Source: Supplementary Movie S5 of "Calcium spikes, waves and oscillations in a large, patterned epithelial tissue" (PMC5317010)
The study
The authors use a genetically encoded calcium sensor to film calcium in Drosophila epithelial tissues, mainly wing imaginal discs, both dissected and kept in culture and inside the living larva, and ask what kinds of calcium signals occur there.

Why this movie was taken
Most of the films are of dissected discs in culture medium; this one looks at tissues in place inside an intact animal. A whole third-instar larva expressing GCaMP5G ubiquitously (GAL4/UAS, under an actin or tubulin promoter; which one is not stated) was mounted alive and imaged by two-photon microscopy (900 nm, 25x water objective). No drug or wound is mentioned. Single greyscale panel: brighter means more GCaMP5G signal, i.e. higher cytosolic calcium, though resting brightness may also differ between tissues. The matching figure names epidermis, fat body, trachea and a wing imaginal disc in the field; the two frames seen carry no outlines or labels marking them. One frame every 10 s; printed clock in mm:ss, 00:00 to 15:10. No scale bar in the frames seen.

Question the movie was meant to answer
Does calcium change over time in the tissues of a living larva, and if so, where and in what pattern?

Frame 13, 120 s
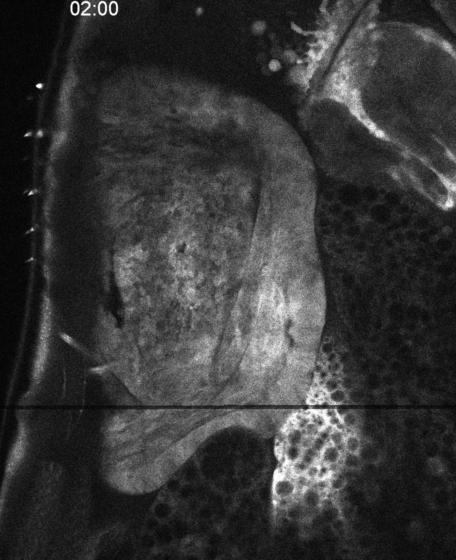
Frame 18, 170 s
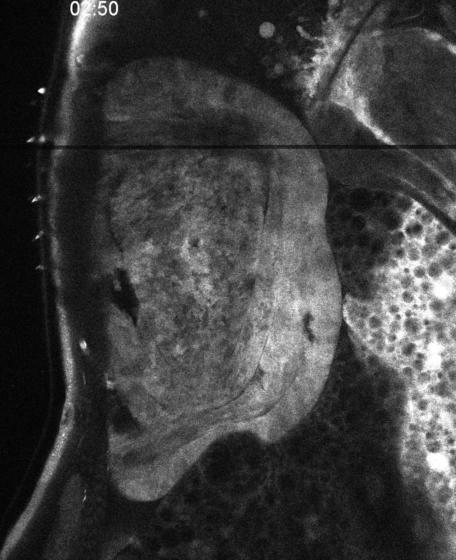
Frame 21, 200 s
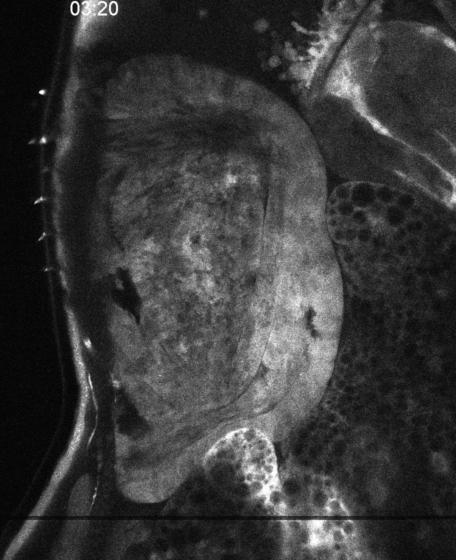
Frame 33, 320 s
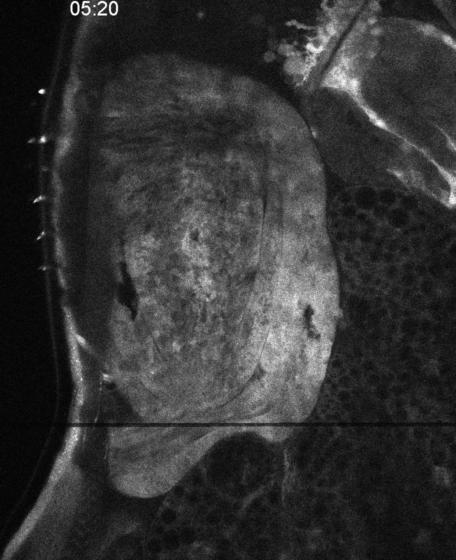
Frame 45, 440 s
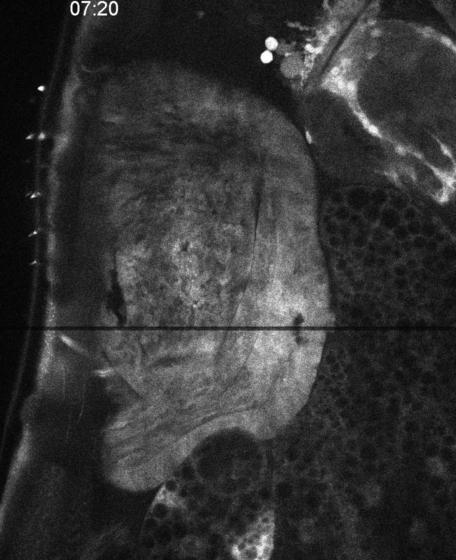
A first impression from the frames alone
The upper lobe answers every second far-side wave (2:1 conduction block). Seen: when far-side waves reach the tissue below this lobe, it fails, fires, fails, fires, fails, fires, fails (about 100, 180, 410, 540, 640, 750 and 840 s). The front stops at about the same border in the 640 and 840 s failures. The summary noted variable success but not the strict alternation. A fixed refractory time does not explain it: the lobe was dark about 230 s after firing (410 s) but fired about 210 s after firing (750 s). The 410 s input was dim, but the 640 and 840 s inputs were broad and intense. Known: excitable tissues with a weak junction can show 2:1 block. Inference: this border may be a low-safety junction whose IP3, store content or gap-junction conductance needs more than one cycle to recover. Caveat: seven events, 10 s sampling, one plane.

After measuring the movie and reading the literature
Fat lobe skips alternate calcium waves, seven waves
In one living fly larva, one fat-body lobe lit up for 3 of the 7 large calcium waves that reached its edge, in strict turn (no, yes, no, yes, no, yes, no), a pattern too short to tell true every-second-wave blocking from slow recovery plus waves of unequal strength.

Untested first: nothing here tests a mechanism. No pacing, faster film or knockdown is available, and no other movie shows fat body in a living larva.

What is seen is clear but small. Waves cross the larval fat body, and 7 large ones reach tissue below a lobe that lies against the wing disc. The lobe answers 3 of 7, in the order no, yes, no, yes, no, yes, no. Its signal rises by 75-103 when it answers and by 0-2 when it does not, against noise of 0.5. High gain shows no hidden response. Failing fronts stop on nearly the same line in 4 of 4 cases, and in 2 of 3 firings the front stands on that line one frame before crossing. All-or-none skipping is found in 13 of 15 lobe tiles and in none of 106 tiles in the middle and lower fat. So the skipping belongs to the lobe. That the line is a cell or lobe edge is inferred.

Several measurements limit the claim. A small patch at 600 s died before the border; if counted, strict alternation breaks. The chance of exact alternation is 1/35 given three firings, but 1/10 if a recovery time already forbids back-to-back firing, and the pattern was picked afterwards. Recovery time alone does not order the waves: one failed 220 s after the last firing and one succeeded at 210 s, a difference of a single frame. The failing one was weak in the strips beside the border, but brightness separates success from failure in only 5 of 13 bands, and the broad, bright 840 s wave also failed. The first failure has no recorded earlier firing.

Could the waves themselves alternate? Peaks zigzag in 30 of 45 middle tiles, where the lobe could feed back, but in only 2 of 61 lower tiles, and the late failures carried more signal than the successes before firing. This rival is possible but not favoured.

The best account is slow recovery of the lobe plus uneven waves. True period-two block is the extreme form of the same idea and cannot be separated with seven waves.

The source paper reports repeated fat-body waves; Figure 2A shows the lobe once dark and once lit, without comment, and plots no fat-body trace. For cultured discs it describes borders that stop waves and proposes refractoriness. The nearest other paper, PMC11696257, shows hormone-driven fat waves with and without gap junctions. What is left as new is one lobe, in one larva, crossed by 3 of 7 waves in strict turn.

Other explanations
1. True period-two (2:1) dynamics at a weak junction (about 17%). For: 7 of 7 in order; fixed line; skipping confined to the lobe (13/15 v 0/106 tiles). Against: 1/10 once refractoriness is allowed; wave intervals irregular (80, 230, 120, 120, 100, 100 s); no pacing. It overlaps with the best explanation, since 2:1 block is recovery longer than the wave interval.
2. The wave itself alternates and the lobe only reports strong ones (about 12%). For: peaks zigzag in 30 of 45 middle tiles; brighter input in 5 of 13 bands; longer signal in firings. Against: only 2 of 61 lower tiles zigzag and 0 of 61 separate firings from failures by peak, so it is not tissue-wide; total middle signal before lobe onset is larger in the 640 and 840 s failures (187, 230) than before firings (121, 99, 131). Middle peaks may include feedback from the lobe.
3. Random success (about 10%). For: 7 waves, post hoc choice. Against: 1/35.
4. Unequal arrival of pulsed hormone, without junctional conduction (about 4%). For: global AKH waves without gap junctions in PMC11696257. Against: fronts here advance and stop at a fixed line. Untested.
5. Firing missed by focus or 10 s sampling (about 2%). Against: droplets in focus while dark; seen firings last 2-3 frames.

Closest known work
NEAREST: PMC11696257 (opened): same tissue, stage and sensor. Calcium waves in larval fat are driven by AKH; local waves need Inx2/Inx3, global ones do not; intrinsic period about 200 s, global about 400 s. Left as new: one lobe border that 4 of 7 large waves failed to cross and 3 of 7 crossed, in strict turn. Not found in the passages read.
PMC5317010 (opened, source): disc borders stop waves and lower downstream frequency; the hinge-fold border is described as stopping waves, not alternate ones.
PMC6312409 (opened) periodic cochlear waves, and PMC6180170 (opened) liver lobule waves: no 2:1 block in the passages read.
PMC4935945 (abstract only): cardiac alternans and Wenckebach block, the general mechanism. PMC2928752 (abstract only): astrocyte model.
8 searches of open titles and abstracts found no alternate block in fat body.

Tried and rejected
Registration over a window including fat body gave false 60-100 px jumps; replaced by disc-only matching. Hidden weak lobe responses in failures: none at 4x gain. Area of middle tissue lit and summed middle signal before lobe onset as predictors: came out against. Input brightness as a clean predictor: downgraded, 5 of 13 bands. Tissue-wide alternation: 0 of 61 lower tiles; my earlier single lower-right ROI that alternated for six waves is not representative. A coarse trace grid in S4 and S7b gave no equivalent.

